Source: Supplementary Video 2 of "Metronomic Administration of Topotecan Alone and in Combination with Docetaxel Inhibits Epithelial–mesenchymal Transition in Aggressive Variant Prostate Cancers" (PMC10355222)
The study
The authors compare human prostate cancer cell lines for stem-like and mesenchymal markers and for behaviour in culture, and test how drug dosing schedules affect them.

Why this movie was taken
It belongs to a set of four videos cited for the comparison of PC-3 and PC-3M cells (PC-3M is described as highly metastatic) in a PDMS microchannel device. Cells are seeded in one inlet line; medium with 10% serum in another line serves as chemoattractant. Channels are 3 µm or 10 µm wide and 10 µm high. The caption does not say which line or width this is; by the scale bar the channels look about 10 µm wide. The cells are probably untreated. Phase contrast, 10x objective, no fluorescent marker. Single panel, one image every 10 min, printed clock 00:00 to 08:00 (h:min), scale bar 50 µm.

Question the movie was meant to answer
Do the cells seeded beside the channel entrances enter the channels, how many, and when?

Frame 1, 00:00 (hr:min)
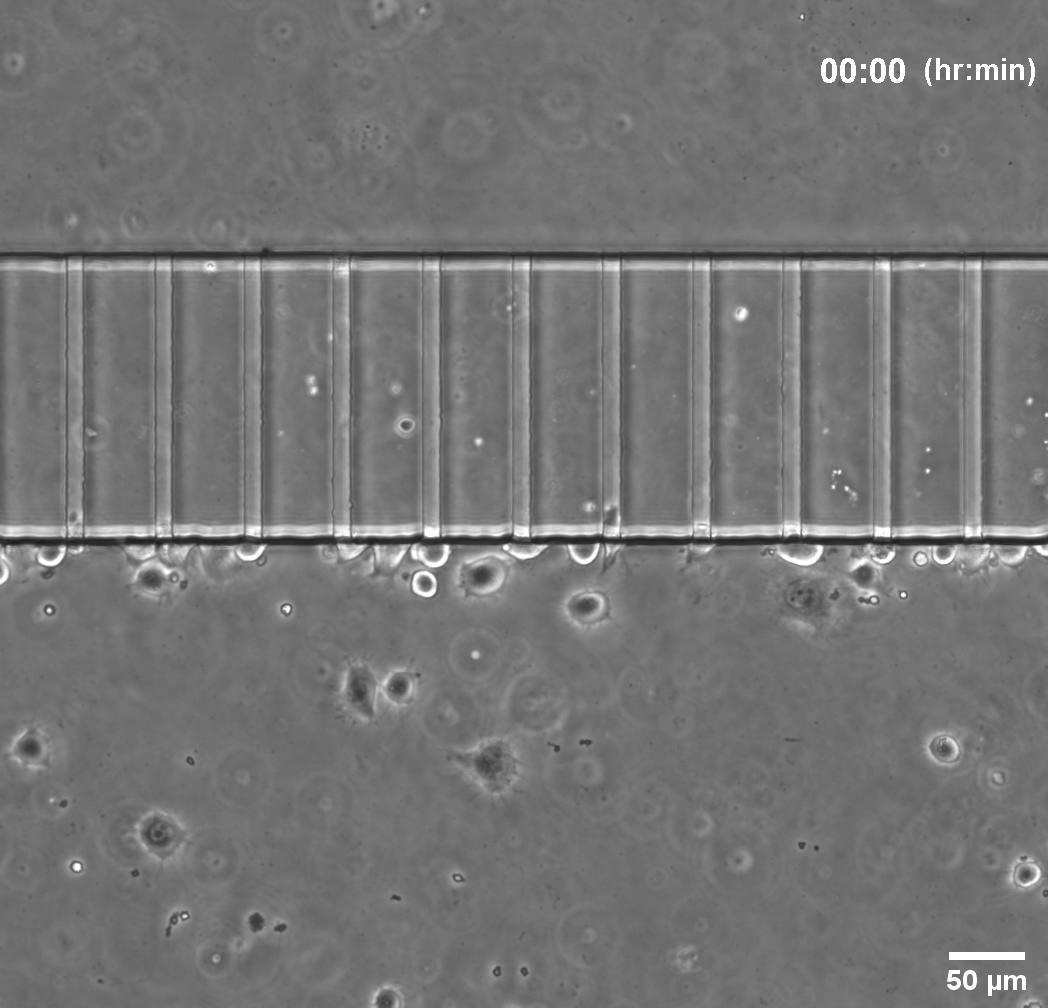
Human prostate carcinoma cells, PC-3 or PC-3M, have been seeded along one edge of a row of eleven channels. These lead to an opposite line that shows no attached cells and is presumably where the 10% serum was added. Serum growth factors and lipids diffusing through the channels should give each cell at a mouth a directional cue. In other carcinoma cells, such cues bias Rac- and Arp2/3-driven actin protrusion toward the source, while integrin adhesion and myosin contraction bring the body and nucleus along. Rounded cells here are about 15–20 µm across, so a channel roughly 10 µm wide and high would require them to elongate and probably deform the nucleus somewhat. The experiment therefore tests directed motility together with tolerance of confinement.

The population is still attaching. Several cells are round and phase-bright, hence thick and weakly spread, whereas others in the open line have flattened and put out short, spiky filopodia or retraction fibres on all sides, with little common polarity. Many cells are packed against the wall, some directly at channel mouths, probably because seeding placed them there rather than because they migrated. No cell body clearly occupies a channel. Small dark structures just inside two entrances could be early protrusions or debris, which later frames should distinguish.

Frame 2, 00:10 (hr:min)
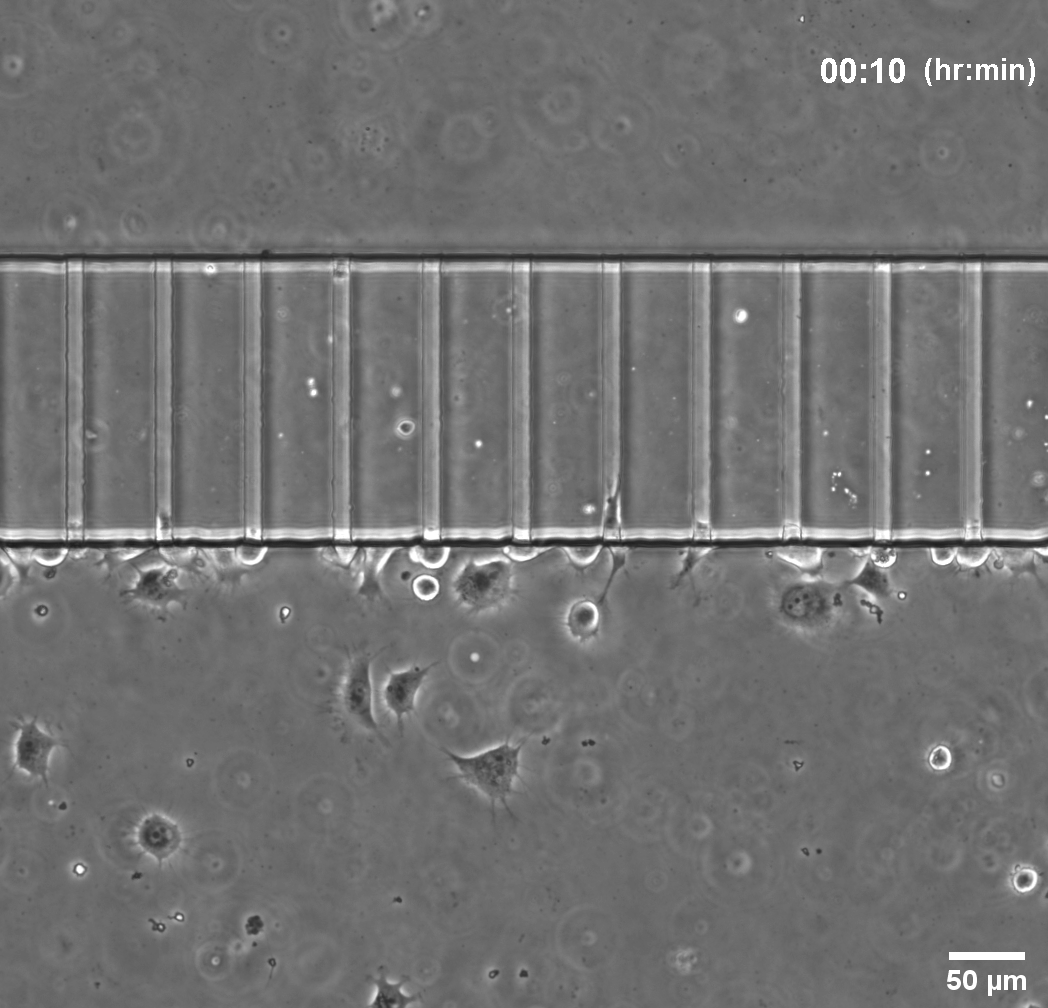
The cells are moving from attachment into active spreading, and at least one is now pushing into a channel. In the seventh channel from the left, the ambiguous dark structure has lengthened into a tapered process reaching nearly 40 µm past the mouth, roughly 15 µm further than before, so it was cellular rather than debris. A thin strand at the same mouth runs back toward a rounded cell; it could be the entering cell's tail or that neighbour's own protrusion. A small dark protrusion also appears just inside the second channel, while the structure in the first has faded, perhaps through retraction.

In the open line, several cells have flattened and become angular, and the touching pair has drawn apart. Integrin adhesion with actin polymerisation probably drives this spreading, while actomyosin tension pulls edges concave between anchored points. Their processes point in varied directions, so spreading alone does not show chemotaxis. A few cells remain round and bright, still poorly attached.

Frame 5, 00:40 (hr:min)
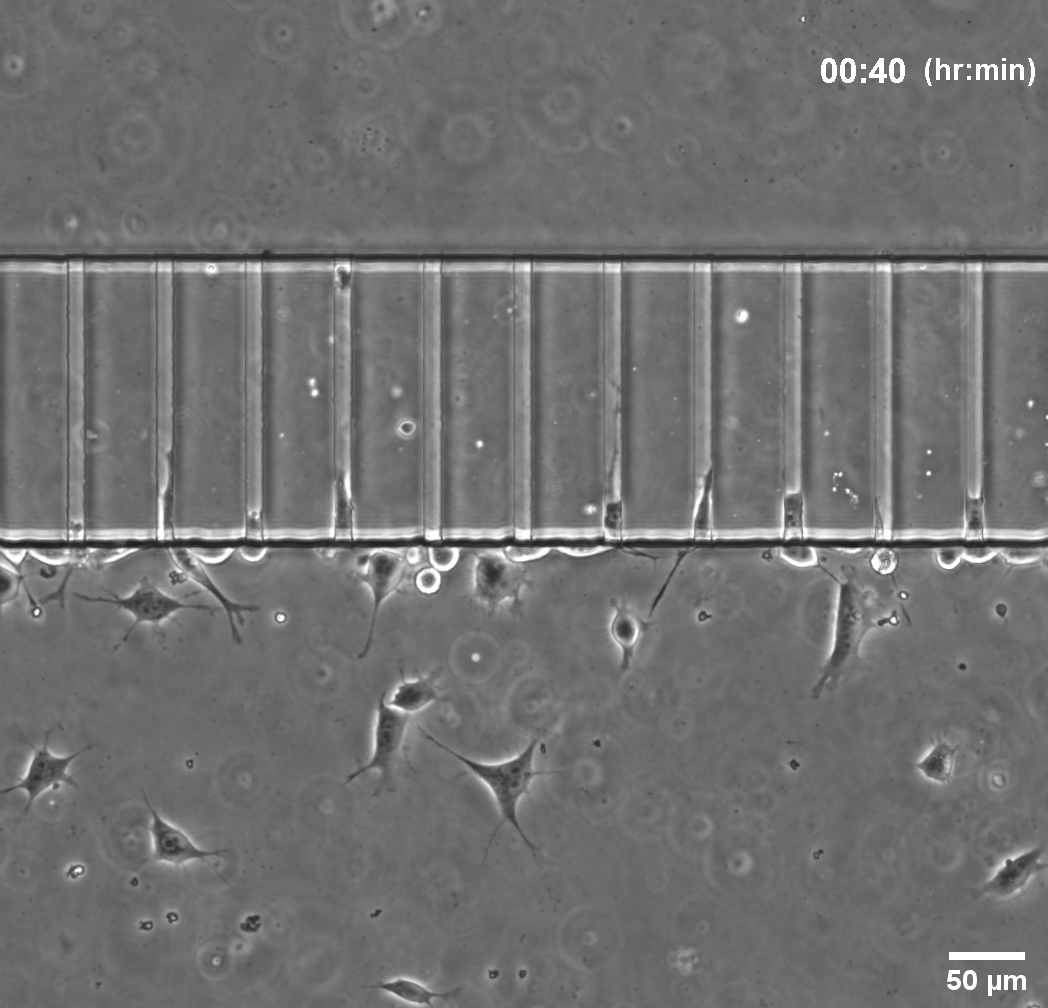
Channel entry has become widespread: cells now extend well inside six of the eleven channels (second, fourth, seventh, eighth, ninth and eleventh). The second channel's cell has advanced its tip to about 60 µm from the mouth, roughly 40 µm in 30 min. Several invaders look polarised across the entrance. In the eighth channel, a tapered front inside appears to continue into a long, thin tail outside, as expected if actin drives the front while myosin must still pull in an adherent rear. The ninth and eleventh cells instead have blunt fronts that fill the width. In the seventh, a dark cell body stays just inside the mouth but sends a hair-thin process about 100 µm in, over half the channel, so exploration runs far ahead of the body. Its strand no longer reaches the neighbouring cell, favouring a retracted tail.

Away from the wall, most cells have flattened into multipolar or spindle forms without common orientation. Inward movement could therefore reflect a steep local serum cue, contact guidance or seeding at the mouths. A small dark body has appeared inside the fourth channel's far end and reaches about 20 µm in from the serum side; nothing led up to it from the seeded side, so it probably came in from there. Whether it is a small cell, a fragment or debris is unclear.

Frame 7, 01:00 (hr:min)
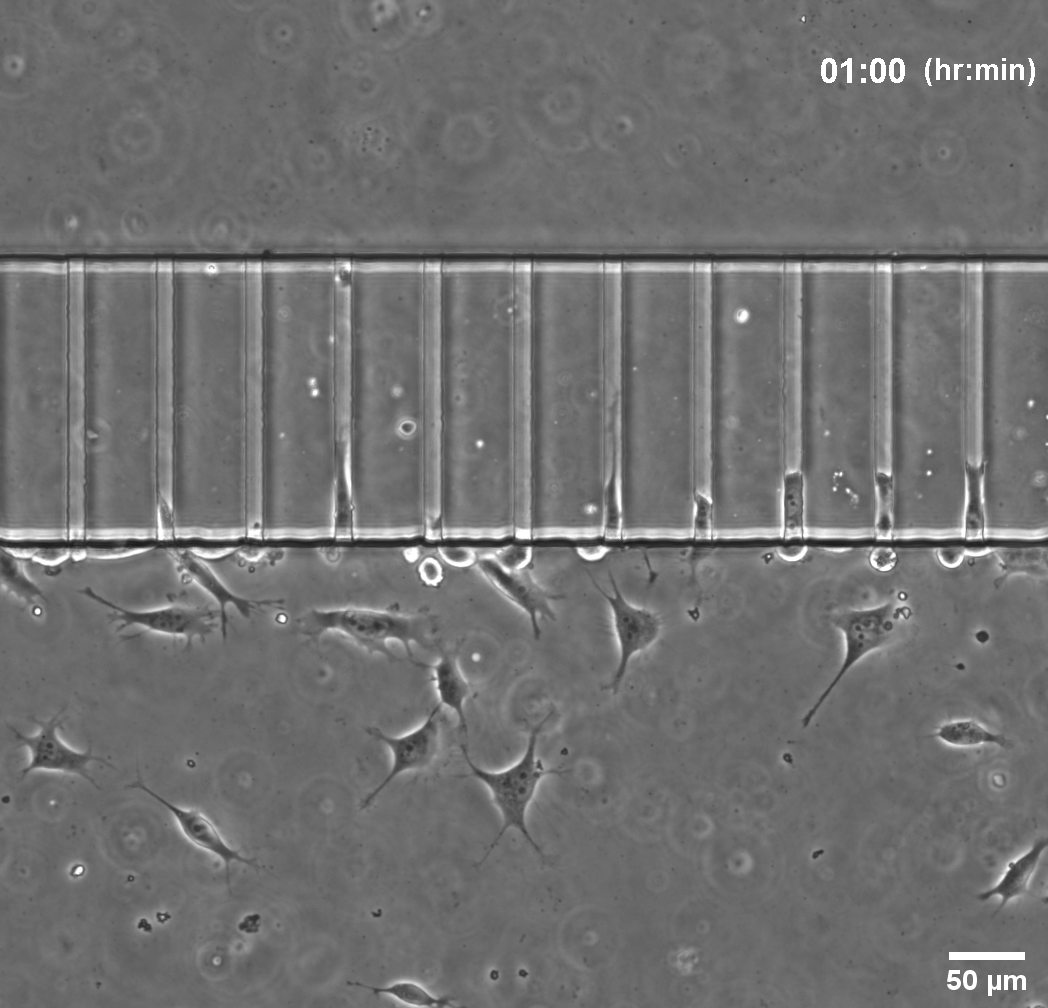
Entry is now diverging: some cells consolidate their hold while others pull back, so an early protrusion does not commit a cell to crossing. The tenth channel has gained a clear invader, reaching about 45 µm from the mouth, which makes seven occupied channels. The eleventh cell has advanced roughly 25 µm, the ninth about 15 µm and the fourth about 20 µm, to some 65 µm, still little more than a third of the channel. The ninth to eleventh fill the width, probably pushing with actin against several walls at once.

By contrast, the second cell's front has withdrawn by about 30 µm and the eighth's by about 15 µm. The eighth's outside tail has shortened too, so myosin contraction probably gathered both ends inward, rather than the whole cell backing out.

In the open line, the cell below the fourth channel has left the wall and stretched parallel to it. Such movement away argues against a strong cue acting uniformly there. No cell has crossed.

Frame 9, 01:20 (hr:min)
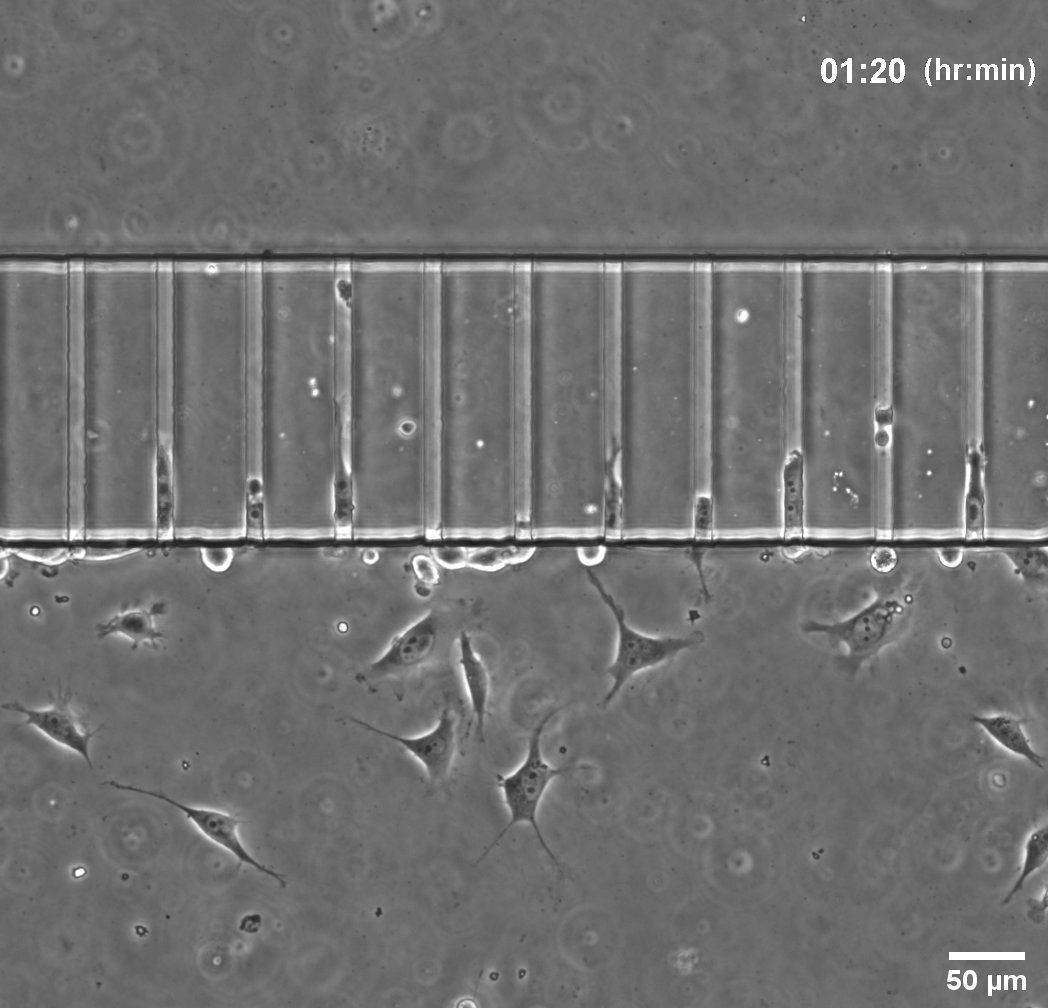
Entry now includes whole-cell translocation. The tenth channel's cell first stretched into a thin-waisted strand, then released its rear, which travelled about 50 µm in 10 min while the front gained about 25 µm. It now sits compact and pinched, wholly inside and nearly halfway across. Such a delayed, rapid recoil suggests that rear adhesions gave way under myosin tension.

The spindle cell whose process reached the second mouth at 01:00 vanished from outside as a broad body filled that channel. The apparent front withdrawal noted earlier was therefore probably a pause before its body followed. The third channel gained an invader reaching about 40 µm, making eight occupied. The eighth cell has stalled, and a process again trails outside its mouth, so its tail was not fully gathered in.

Outside, a cell near the second channel shrank to a spiky, compact form, while others reoriented without common polarity. Guidance remains strongest at the mouths, but confinement and serum cannot be separated. No seeded cell has crossed.

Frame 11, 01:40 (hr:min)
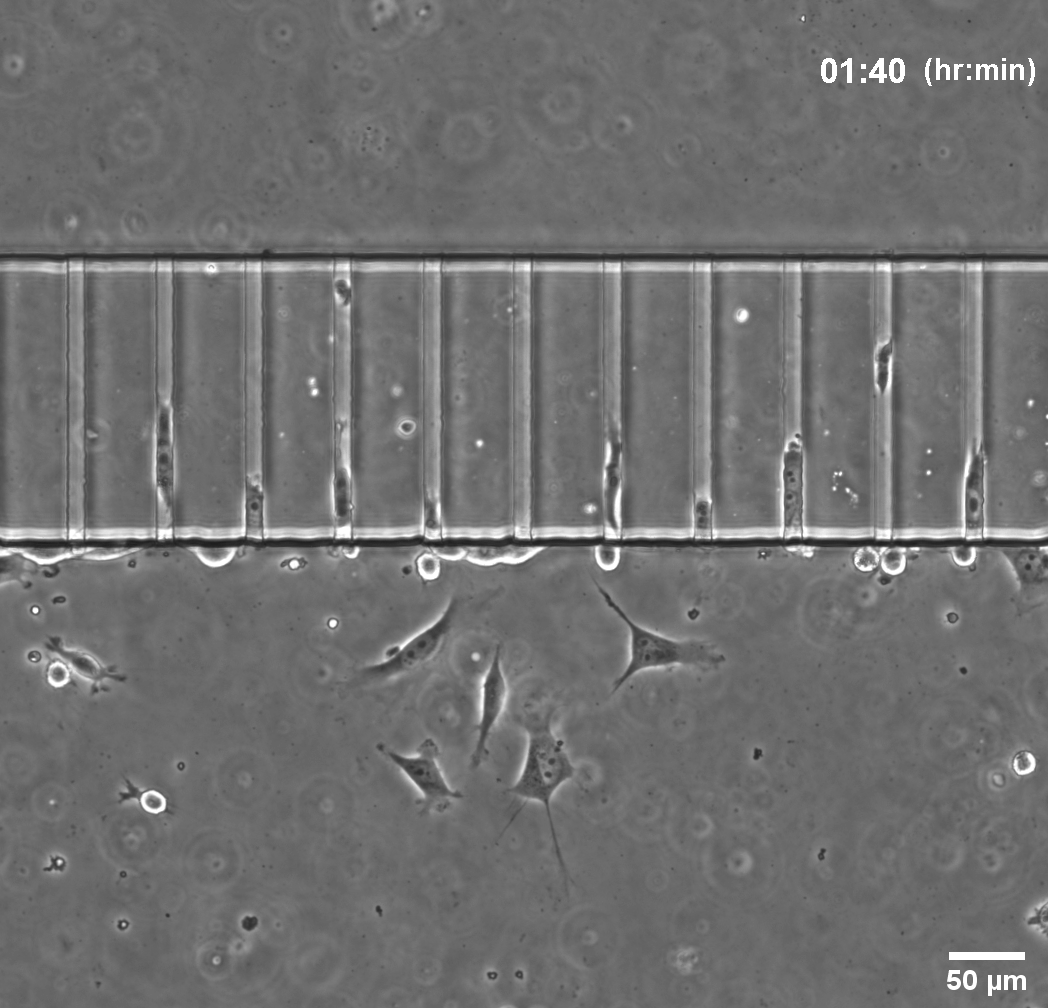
The cells are alternating between spread and rounded states outside, while the tenth channel's cell makes sustained progress. It keeps a compact body, now tapered, and has advanced about 40 µm in 20 min, roughly two-thirds of the way across. Front and rear move nearly together, so protrusion and rear release now seem coupled, unlike its earlier stretch and recoil. The second cell has gained about 25 µm and drawn its body off the mouth, though a thin tail still trails back toward it. The eighth's outside tail is now gone, but its front made no net progress. A short invader in the fifth channel makes nine occupied; the sixth's small protrusion disappeared.

Outside, about four spread cells became round and phase-bright, one leaving a dark remnant attached. The one below the tenth mouth apparently rounded, then reached the wall. So many in 20 min makes mitosis an unlikely shared cause; rapid actomyosin contraction with adhesion loss is more probable, though stress is possible. The compact spiky cell briefly re-elongated, showing that contraction can reverse. None has crossed.

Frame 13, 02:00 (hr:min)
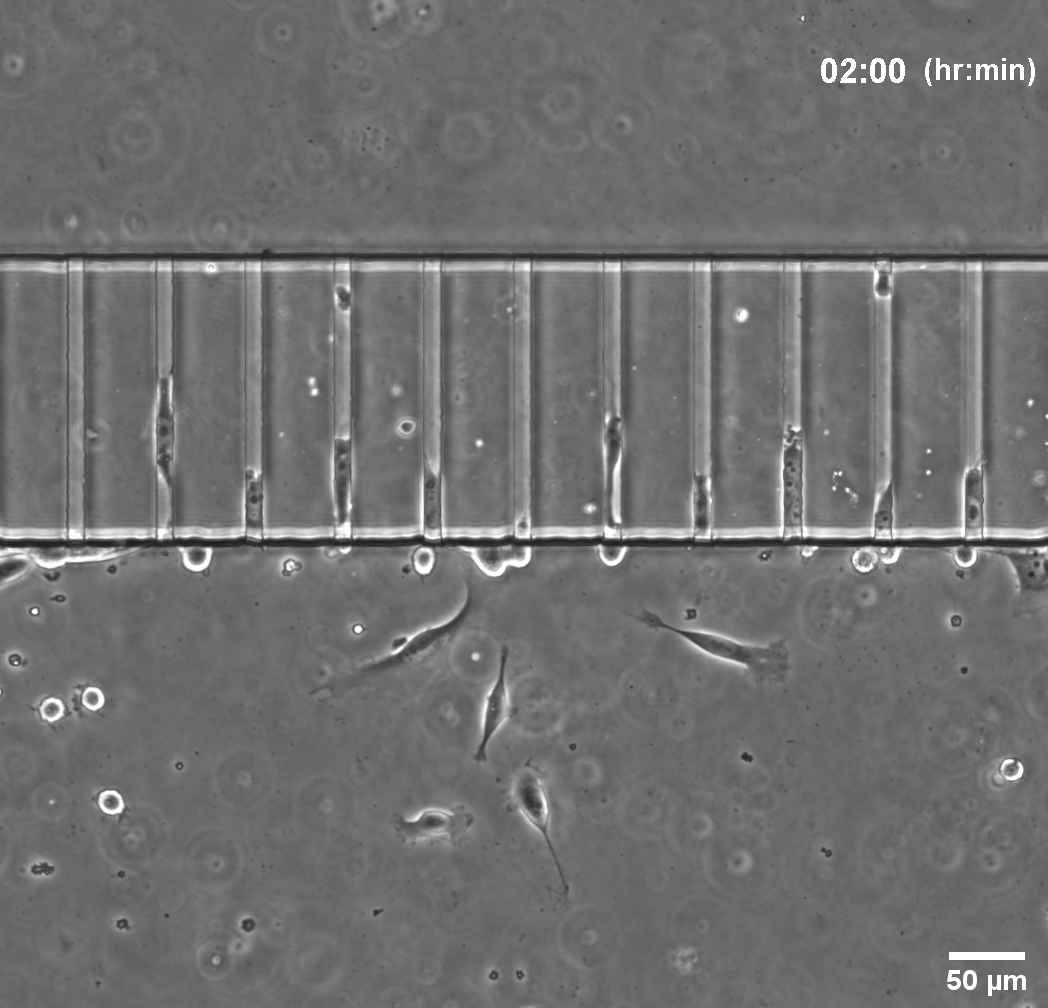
The tenth channel's first cell has reached the far exit, the first seeded cell to traverse the channel, though it has not visibly emerged. It advanced about 50 µm in 20 min, stretching a thin tail before shortening again. This matches repeated protrusion and myosin-driven rear retraction with weak adhesion; some push from residual flow cannot be excluded. Behind it, one of the rounded cells at the mouth has apparently squeezed in, reaching nearly 40 µm, so nine occupied channels hold at least ten seeded invaders.

Others move more slowly: the second, fourth and fifth cells progress, the eleventh's front retracts about 15 µm, and the seventh's body shifts forward, drawing out a thin rear.

In the open line, the large multipolar cell contracted until phase-bright, then re-elongated within 10 min, supporting reversible contraction rather than mitosis there. Two cells on the left remain round after losing processes. The three-armed cell became a spindle with a broad lamella directed along the wall, so polarity here still does not consistently follow the serum cue.

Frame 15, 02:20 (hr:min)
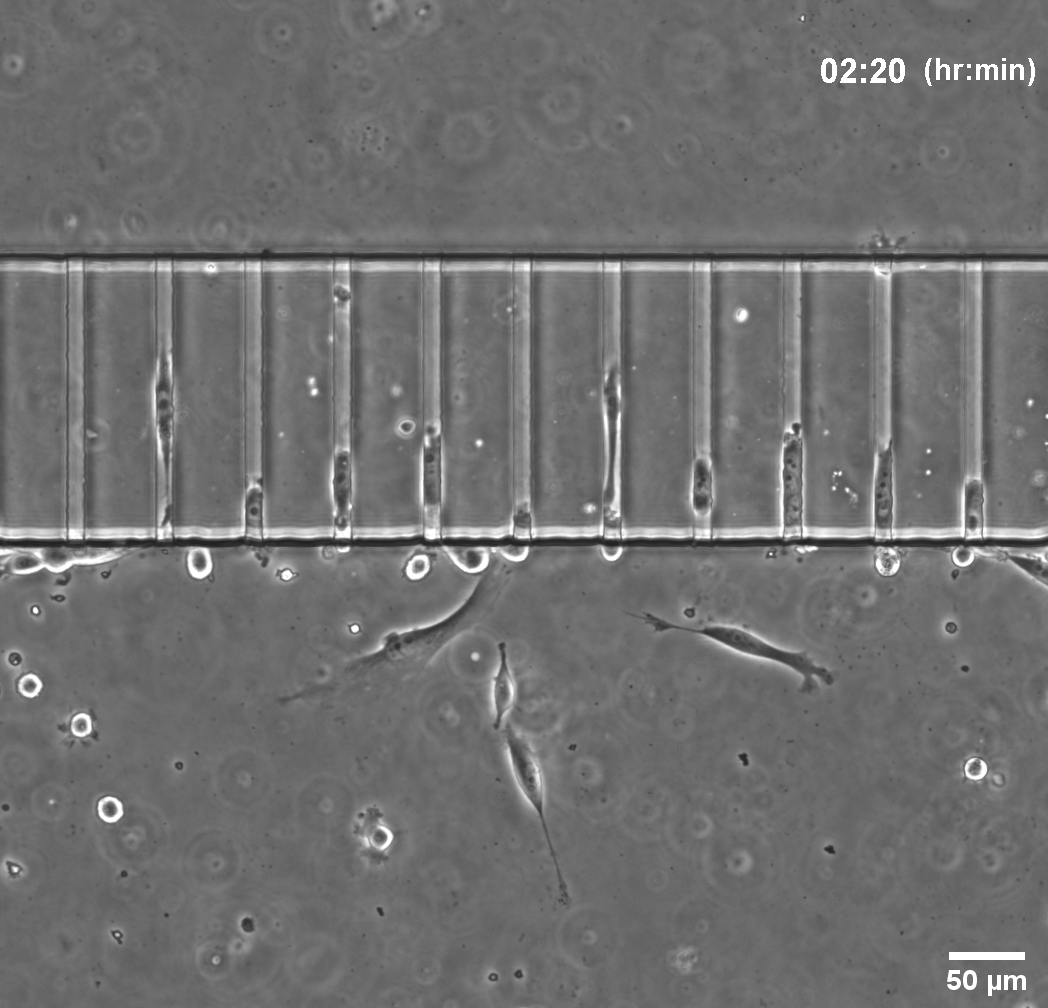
The tenth channel's first cell is now emerging into the serum-side line, where small, spiky protrusions appeared at the exit by 02:10 and persist as its body leaves the channel. It is apparently re-spreading on open substrate, so confinement did not abolish adhesion or protrusion. Its follower has gained about 25 µm and fills the width.

A short invader in the sixth channel makes ten occupied channels; only the first remains empty. The fifth and seventh cells advanced about 30 µm. The fifth kept a compact body and freed its rear from the mouth, whereas the seventh drew out a long, thin rear, suggesting that protrusion outpaces tail release. The eighth has finally pulled its rear inside. The third, ninth and eleventh made little net progress.

Outside, a spread cell far from the wall elongated, then rounded within 10 min, leaving attached remnants, consistent with strong contraction and adhesion loss. The right-hand spindle extends mainly along and slightly away from the wall, again without clear serum-directed polarity.

